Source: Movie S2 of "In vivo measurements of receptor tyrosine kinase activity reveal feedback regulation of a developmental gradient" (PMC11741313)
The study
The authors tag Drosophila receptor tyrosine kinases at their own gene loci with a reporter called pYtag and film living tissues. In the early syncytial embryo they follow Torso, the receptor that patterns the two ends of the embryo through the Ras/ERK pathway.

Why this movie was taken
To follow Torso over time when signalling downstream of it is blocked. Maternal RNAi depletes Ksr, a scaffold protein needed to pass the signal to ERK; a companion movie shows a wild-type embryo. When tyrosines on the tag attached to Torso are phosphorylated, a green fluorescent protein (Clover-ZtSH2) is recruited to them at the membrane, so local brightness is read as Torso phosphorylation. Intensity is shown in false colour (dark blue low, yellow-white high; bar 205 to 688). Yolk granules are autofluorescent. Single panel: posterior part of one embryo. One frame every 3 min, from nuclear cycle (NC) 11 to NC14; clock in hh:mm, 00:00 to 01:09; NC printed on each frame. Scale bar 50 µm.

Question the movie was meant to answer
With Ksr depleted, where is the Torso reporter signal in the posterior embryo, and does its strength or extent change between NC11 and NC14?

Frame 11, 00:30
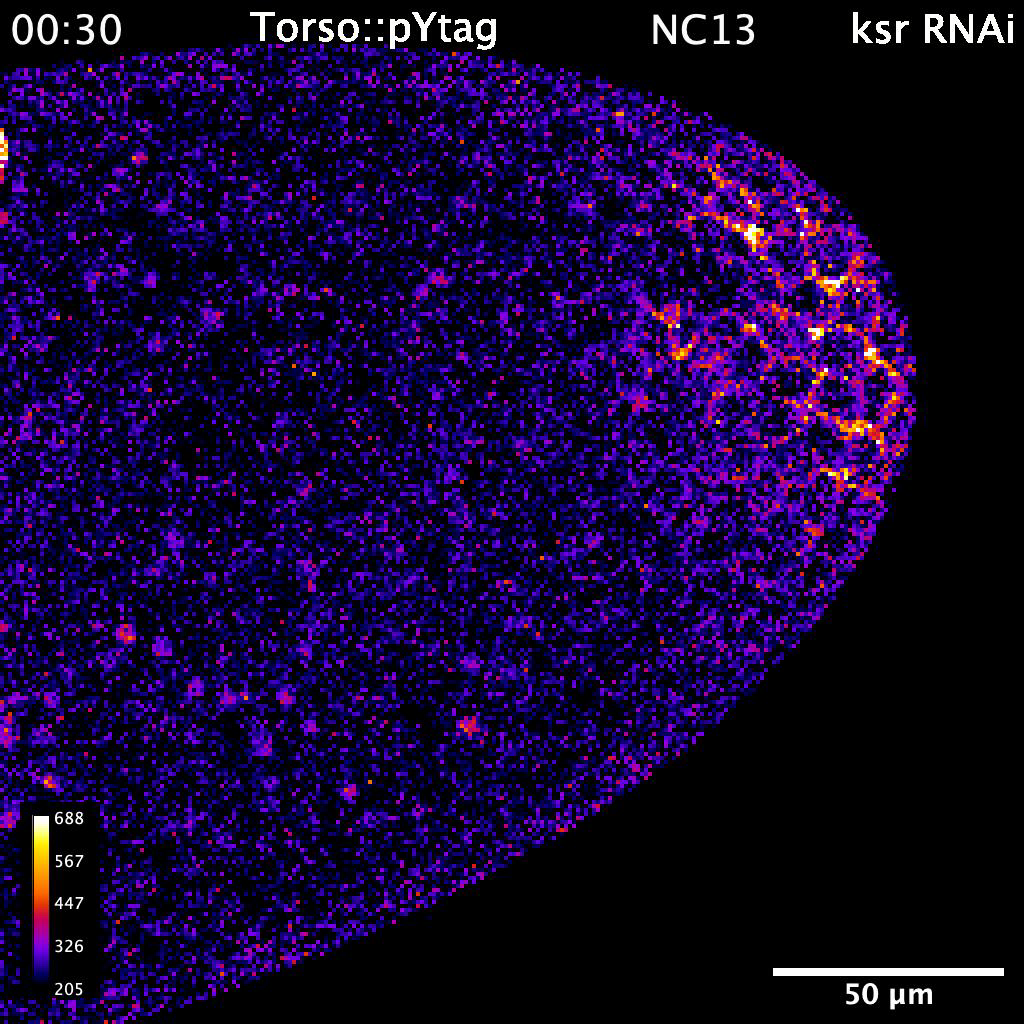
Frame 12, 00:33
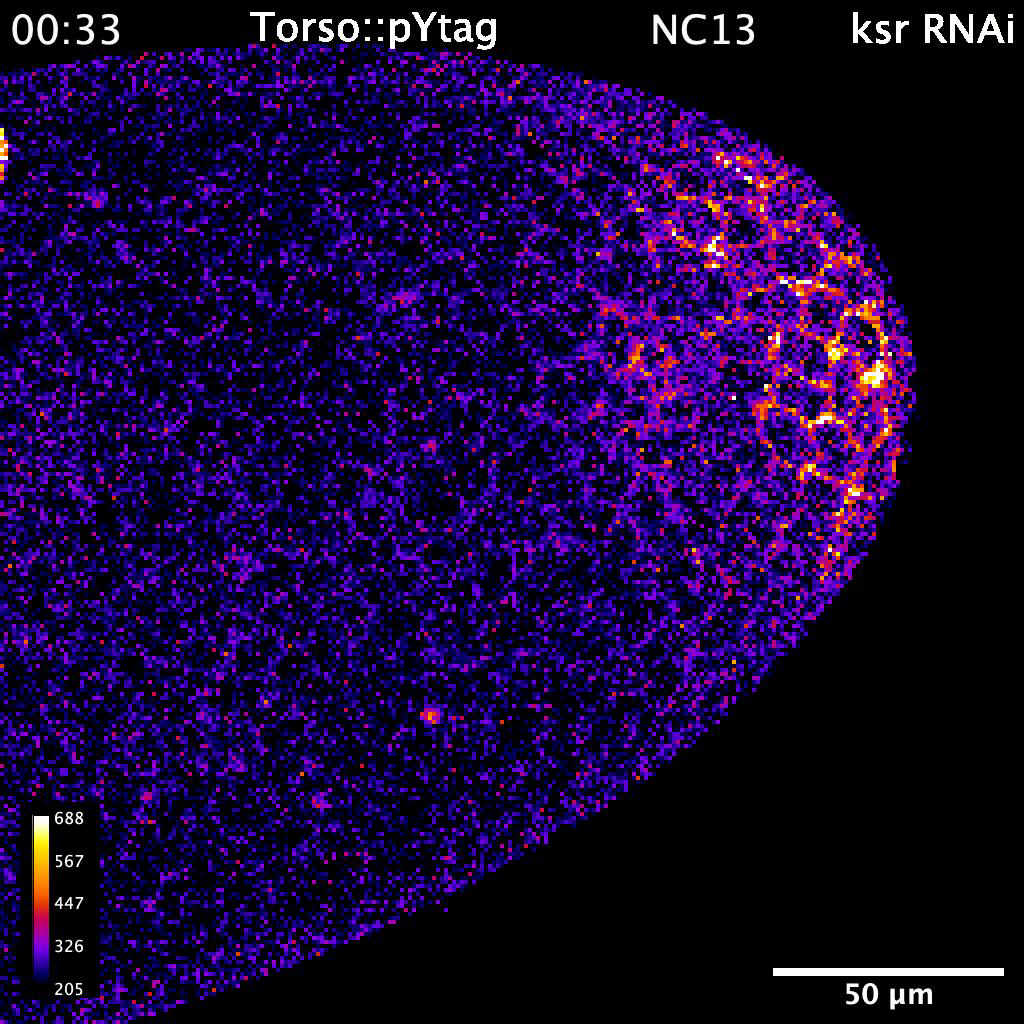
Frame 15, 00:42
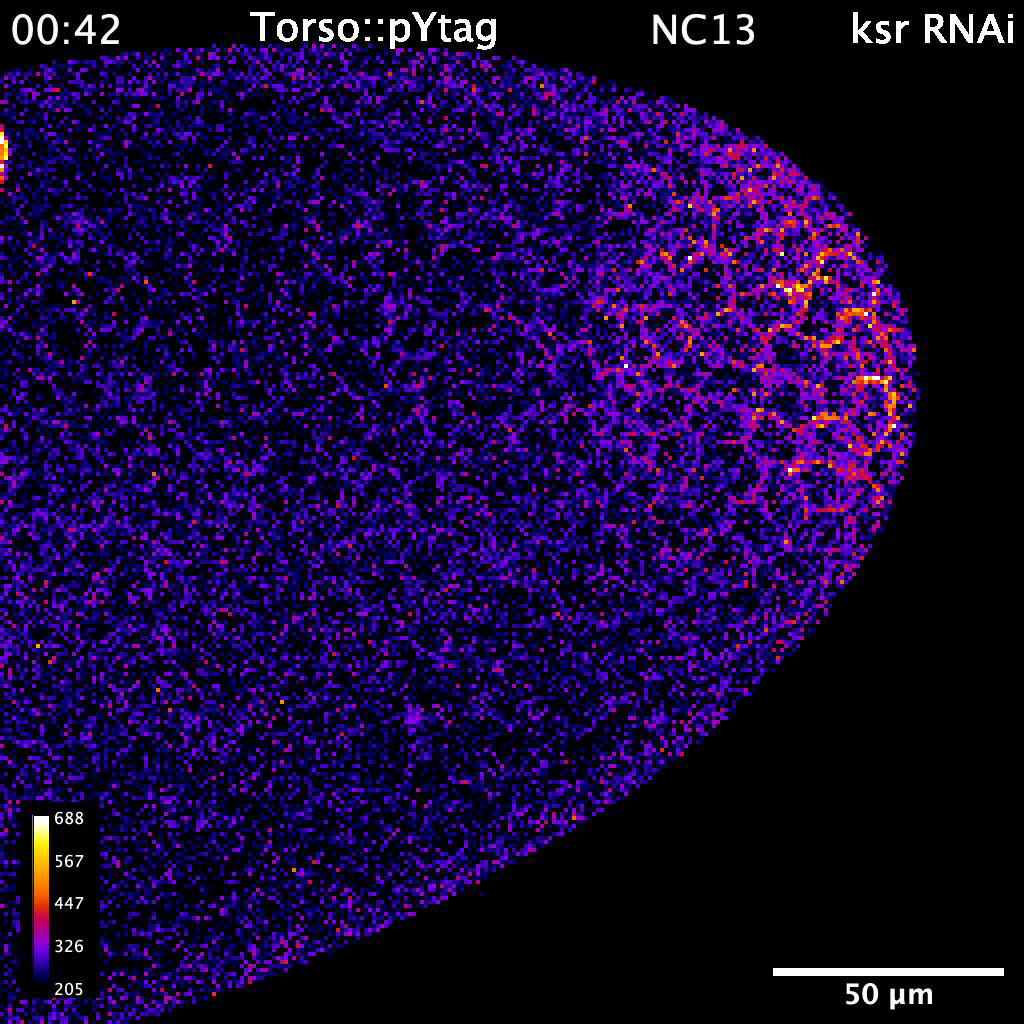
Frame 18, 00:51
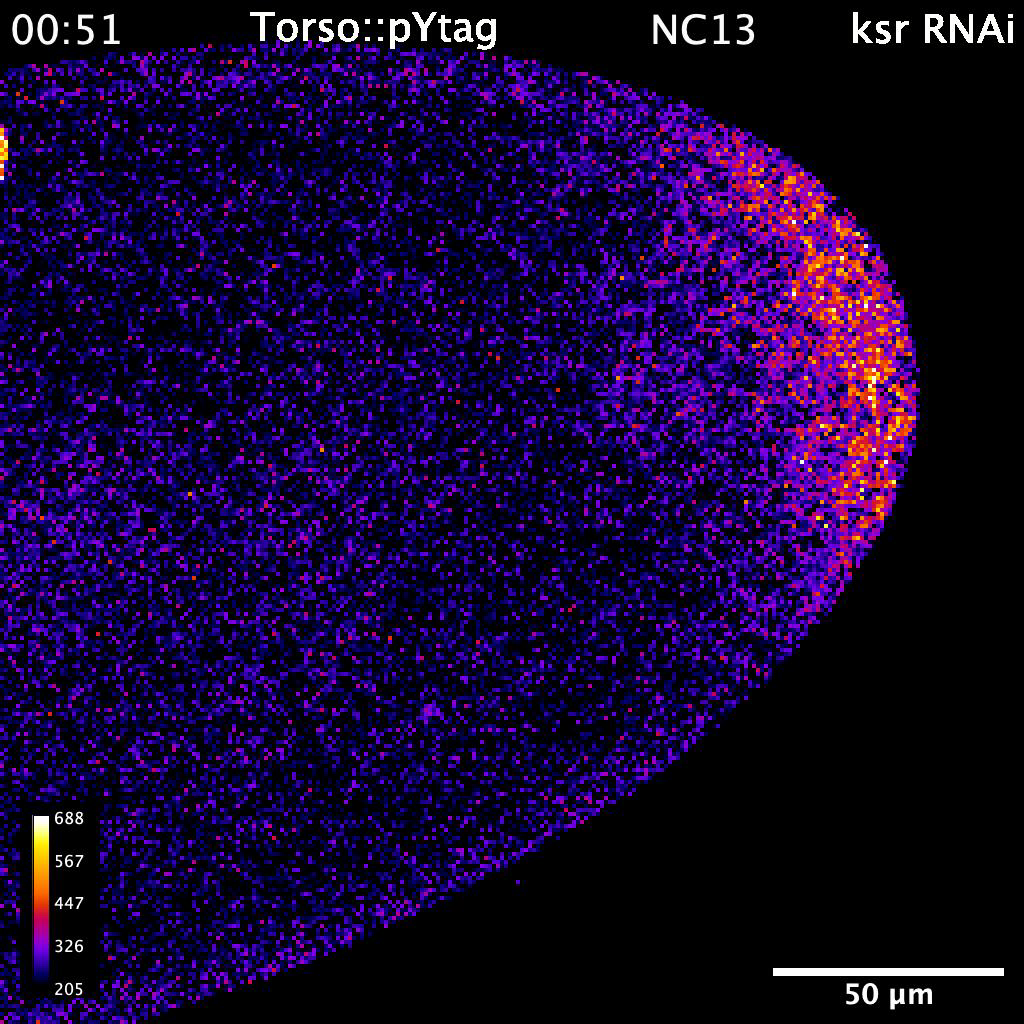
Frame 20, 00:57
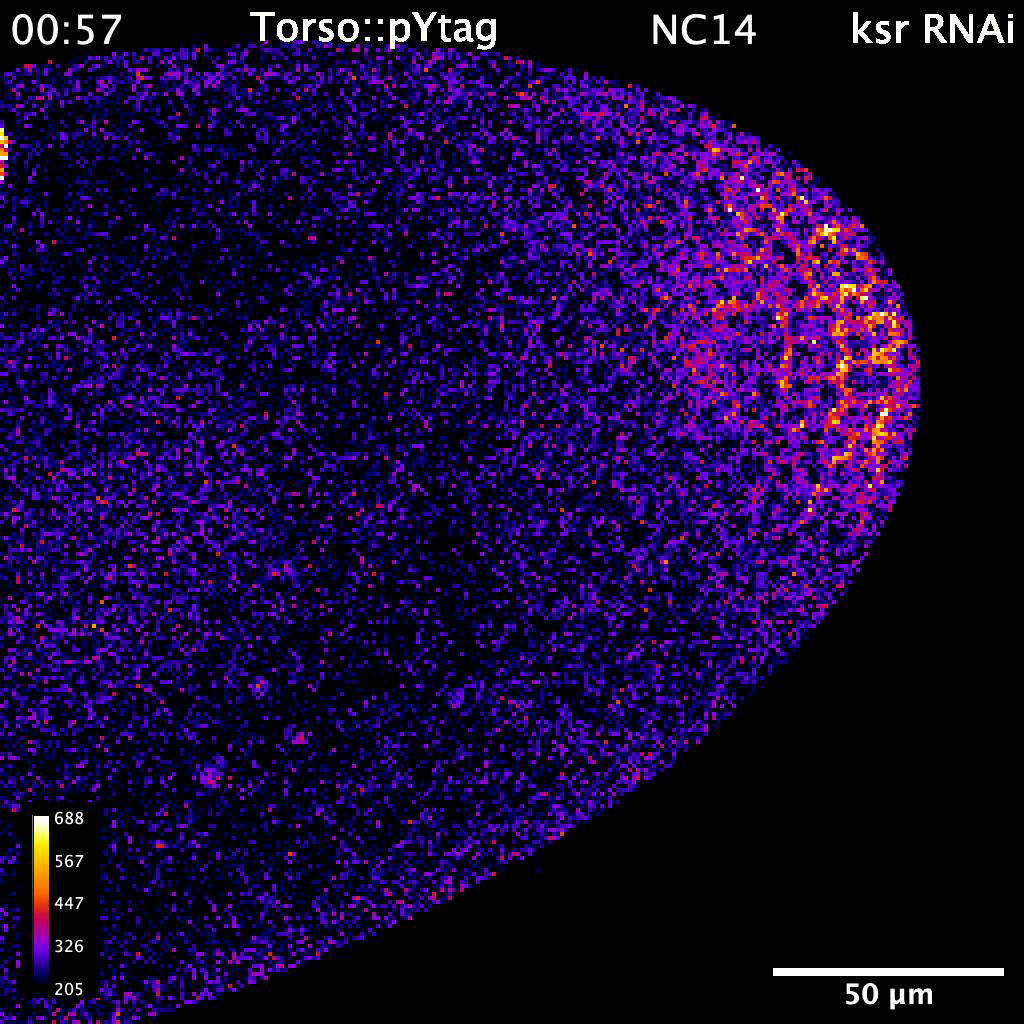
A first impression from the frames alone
Torso reporter dips through NC13, then rebounds within 3 min. Seen: the mesh is bright at 00:33-00:39, weakens stepwise from 00:42, is weakest at 00:48, then becomes a dense bright cap at 00:51 and bright lines at 00:54. The NC11-12 and NC12-13 transitions show no comparable trough. My earlier comparison with the wild-type companion put its lasting fade in the same cycle. Inference: a Ksr-independent brake, or residual Ksr, may still lower Torso phosphorylation in NC13, with Ksr/ERK needed to make the loss permanent. Other possibilities are furrow membrane leaving the plane before it flattens into caps, or a phosphorylation pulse near mitosis. From other work, furrows should be deepest near metaphase, so a gradual fade before mitosis is not the simplest membrane prediction.

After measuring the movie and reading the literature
Torso reporter dips late in cycle 13, rebounds
In one fly embryo with blocked ERK signalling, the glow marking active Torso receptor fades late in the thirteenth nuclear cycle and jumps back within one 3-minute frame as the nuclei divide; the one normal embryro available shows a weaker version, and the cause (moving membrane or real receptor switching) is untested.

First, the limits. The tests that would settle cause (reporter summed through depth, normalised to membrane and total Torso, in several embryos) cannot be run: there is one ksr RNAi movie and one wild-type movie, each single-channel at 3-minute steps. The closest substitute came out partly against the leading explanation.

The dip and rebound are real in the pixels. In ksr RNAi, cap signal above background is 108-110 at 00:33-00:39, 79±3 at 00:48, 133±6 at 00:51 and 143±6 at 00:54. Three region choices agree. Lines lose 40% while gaps change little; the return starts diffuse and sharpens. Small shifts and correlated mesh patterns into the trough argue against splicing or refocusing.

Mean signal dips and rebounds at 2 of 2 divisions from cycle 13 to 14, one per embryo, and at 0 of 4 earlier divisions with the main region. So the first reader was right that this division stands out. Two refinements: the trough is no lower than the embryo's own cycle 11-12 level, and wild type also rebounds, from 45±2 to 61±3, so its fade is not simply permanent. Mesh contrast resets at 5 of 6 divisions, but contrast also falls when lines merely blur.

The leading explanation, at about 45%, is membrane remodelling. Furrows lengthen toward metaphase and shorten in telophase, and a second ingression is robust only in cycle 13. If, as in the paper's quantification, the movie is a maximum projection, receptors spread over longer furrows would look dimmer. That is inference. Some support: the ligand-independent mid-embryo mesh also fades over cycle 13 in ksr RNAi.

Much counts against it as the whole story. The cap falls more than that mesh in both embryos. In ksr RNAi the cap then rises 1.86-fold while the mesh falls to 0.65. The rim shows no inward movement. Wild-type contrast swings strongly in cycle 12 too. A real change in Torso phosphorylation that does not need ERK is therefore a serious rival, about 33%. Residual ERK, acknowledged as very low, movement, or a slow embryo are less likely.

The paper neither describes nor plots this; its quantified embryos were imaged once per cycle. What remains new is the within-cycle change in these two embryos. In the ksr RNAi embryo, the moment chosen between late cycle 13 and early 14 changes the reading almost twofold, so matched timing matters. Across and after this division ksr RNAi (79-143) still exceeds wild type (41-61), consistent with the authors' main result.

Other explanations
1. Real, cell-cycle-linked change in Torso phosphorylation, not needing ERK (phosphatase, endocytosis, re-exposure to ligand at division): ~33%. For: cap and Torso-OFF mesh move apart, opposite ways at the rebound in ksr RNAi; rebound exceeds every earlier value. Against: no normalisation to membrane or total Torso; WT rebounds match.
2. Residual Ksr/ERK feedback: ~10%. For: authors note very low residual ERK activity; WT, with ERK, loses more. Against: release within one frame at division is fast; mean pattern amplitude stays high over NC11-14.
3. Embryo movement or z position: ~7%. For: shifts at frames 11-12. Against: small shifts in frames 13-21 (<=1.2 px); same cycle phase in WT.
4. A delayed or unhealthy embryo: ~5%. For: NC13 labelled 9 frames against 5. Against: WT shows the same direction.
Bleaching, saturation and splicing do not explain fall plus recovery.

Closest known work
Nearest: PMC11741313 / PMC12356409 (opened, passages), same reporter and movies; reports WT decline between cycles and persistence in ksr RNAi. Left as new: the within-cycle fall and rebound across NC13-14, seen in 1 ksr RNAi and 1 WT embryo.
PMC4359736 (opened, passages): furrow, cap and endocytosis cycle; no Torso.
PMC5786337 (opened, passages): furrow depth over NC10-13, second ingression robust only in NC13; no receptor.
PMC7615346 (opened, passages): ERK activity lost just before mitosis in zebrafish and Drosophila embryos; similar dip and return, but ERK, not receptor phosphorylation.
PMC13390627 (opened, passages): Torso-dependent PIP3 at the pole around NC10; no cycle-phase test in passages read.
PMC7808676 (abstract in search only): mitotic storage and redistribution of FGF receptors; different receptor, analogy only.

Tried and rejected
Tip-centred circle: in WT it covered the dark pole-cell region; replaced by brightness-defined ROIs at three thresholds. My first reading that dips are a general every-cycle pattern: rejected for mean signal (0 of 4 earlier divisions, main ROI); it holds only for mesh contrast (5 of 6). Radial autocorrelation for cell spacing: ambiguous in WT late NC13, not used to re-time cycles. Rim-depth profile: no inward shift; counted against furrow deepening, though projection mixes depths and the WT rim lies behind pole cells. Mid-embryo mesh before 00:33: yolk may remain, not relied on. Searches for within-cycle Torso change: none found.

